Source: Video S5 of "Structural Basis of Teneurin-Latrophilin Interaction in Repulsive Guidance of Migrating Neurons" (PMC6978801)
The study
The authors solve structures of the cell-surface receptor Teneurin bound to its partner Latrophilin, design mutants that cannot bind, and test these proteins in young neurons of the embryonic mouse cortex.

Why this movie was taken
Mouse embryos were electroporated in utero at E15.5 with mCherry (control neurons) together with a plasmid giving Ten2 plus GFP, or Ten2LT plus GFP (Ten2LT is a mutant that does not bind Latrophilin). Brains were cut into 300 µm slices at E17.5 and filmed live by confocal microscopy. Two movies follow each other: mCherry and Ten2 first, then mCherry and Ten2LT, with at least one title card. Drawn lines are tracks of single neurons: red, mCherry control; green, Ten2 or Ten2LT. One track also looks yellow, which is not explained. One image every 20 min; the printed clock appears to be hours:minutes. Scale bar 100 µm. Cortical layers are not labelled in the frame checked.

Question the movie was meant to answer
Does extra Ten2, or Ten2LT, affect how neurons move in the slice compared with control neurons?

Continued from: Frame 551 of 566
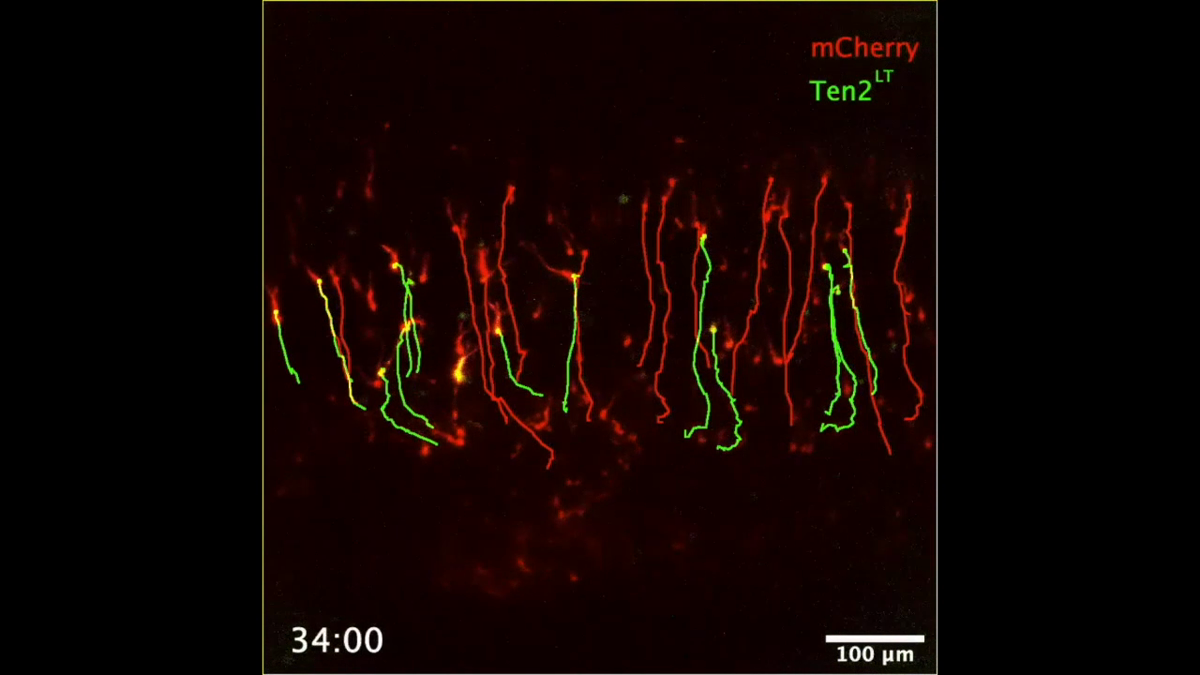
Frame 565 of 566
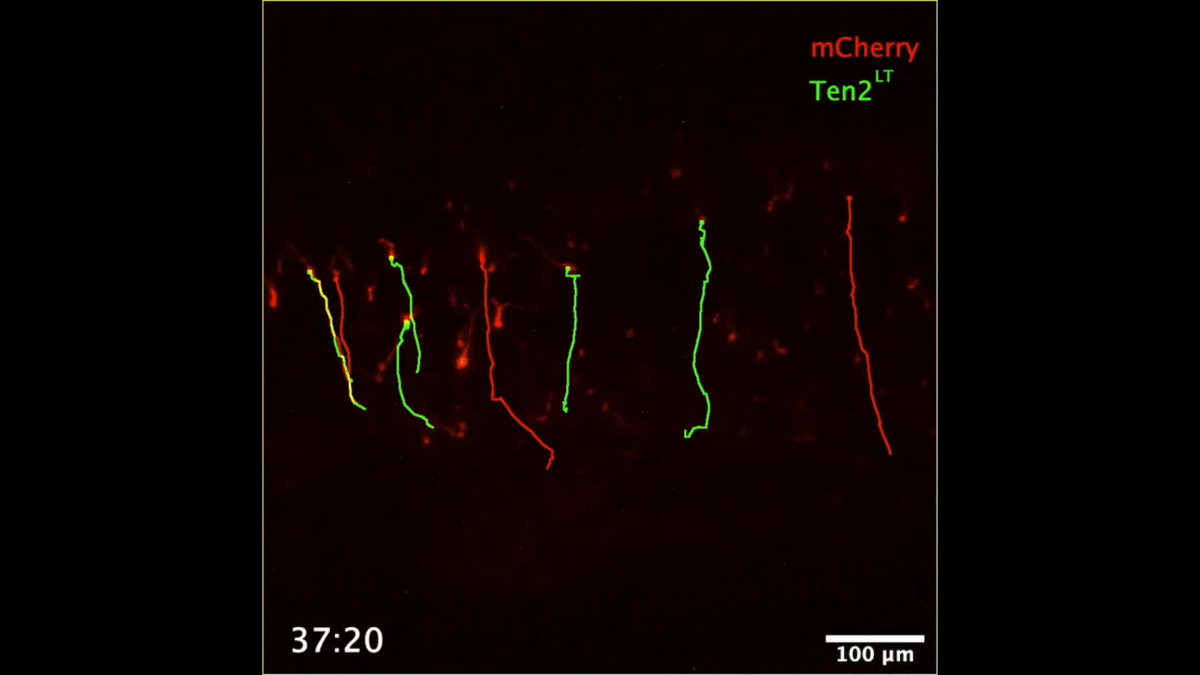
The Ten2LT neurons end the recording mostly parked. Nearly all surviving tracks advance only about 5-10 µm toward the pia, and the deep spots and a tracked control rise about as far, mainly after 36:40, so this is mostly tissue drift. Only the highest tracked Ten2LT leader gains a little more, roughly 15 µm, and ends about 25 µm below the most advanced remaining tracked control. Three other leaders rest about 60-75 µm below that control, and a late follower about 125 µm below it. Two other tracked controls, at the near end, lie level with their Ten2LT neighbours, so the lag is not shown everywhere.

The vanishing tracks do not mean that neurons died or left, since mCherry bodies remain near several endpoints. GFP signal fades until the large Ten2LT neuron looks mCherry-only, probably through bleaching or slice decline, so late cells can no longer be sorted reliably.

Overall, Ten2LT neurons climb and orient well but lag at least some controls. Losing Latrophilin binding may soften the Ten2 stall without abolishing the lag, leaving residual activity or overexpression possible. This recording stops 17 h earlier than the Ten2 one, so later resumption or a widening gap remains unseen.

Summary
Newborn cortical neurons climb by extending a leading process, gripping the surroundings, probably radial glia, and pulling the nucleus forward in jumps. In the Ten2 slice, most cells explored a deep band for about 4 h. Control and Ten2 neurons then climbed with overlapping gains until about 24:00. Most leading Ten2 somata stalled after that, although their processes still branched and extended, while controls passed them. Two pairs of Ten2 neurons met and stayed together at the stalled depth. By 54:40 leading controls sat almost 200 µm beyond leading Ten2 cells. Some processes became beaded after about 51:40, so slice decline may affect the last hours.

In the Ten2LT slice, tracked mutant cells climbed radially from roughly 8-10 h and kept pace with most nearby controls until about 18:00. One untracked mutant cell that climbed first stopped low at about 10:00. Several leaders slowed from 16:40 onward and had parked by 26:00-28:00; late followers kept climbing until about 33:20. At 37:20 nearly all were still. The highest lay about 25 µm below the most advanced tracked control, but two other tracked controls ended about level with Ten2LT neighbours, so the mutant's lag depends on the control chosen.

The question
This movie answers it partly. Extra Ten2 does not prevent climbing (frames 141-183), but tracked Ten2 neurons then stall while controls continue (frames 183-321), and some travel sideways. Ten2LT neurons take straighter, mostly radial paths (frames 457-565). Their lag behind controls is smaller and inconsistent, despite pauses (frames 503-551). This suggests that Latrophilin binding contributes to the Ten2 effect, without proving rescue. There is one slice per condition, few selected tracks, unequal durations, GFP that fades in the Ten2LT slice and no measure of surface receptor. Many GFP cells also carry mCherry, so the controls are clean only if they lack GFP.

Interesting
1. Several Ten2 neurons stop at a similar depth, and twice one ends against another (about 30:40 and 46:00). They may meet a local repulsive or adhesive cue, or hold on to each other: Ten2-expressing cells aggregate in culture, and Ten2 dimerisation and Latrophilin binding exclude one another [PMC13269823]. Two Ten2LT tracks also converge, so contact need not depend on Latrophilin. Confidence is moderate for the stall, low for the cause. Sparse labelling, Latrophilin removal from surrounding cells and a mutant that cannot bind Teneurin would separate these.

2. Some Ten2 cells extend pia-directed processes without the soma following. Ten2 may leave process growth working but disturb grip or nuclear pulling. One Ten2LT cell showed a similar but temporary uncoupling, so confidence is low to moderate. Centrosome, nuclear and actomyosin reporters could locate the failure.

3. Two Ten2 neurons at the band's far end travel over 100 µm mainly along it, one after reversing, and deeper GFP-positive cells move away from the pia. Multipolar neurons normally move tangentially [PMC7527468], so these may simply not have turned radial; weakened guidance or disrupted fibres are alternatives. Confidence is low: nearby controls later climbed radially, but few cells are tracked. Labelling radial glia and tracking many matched cells in 3D would test this.

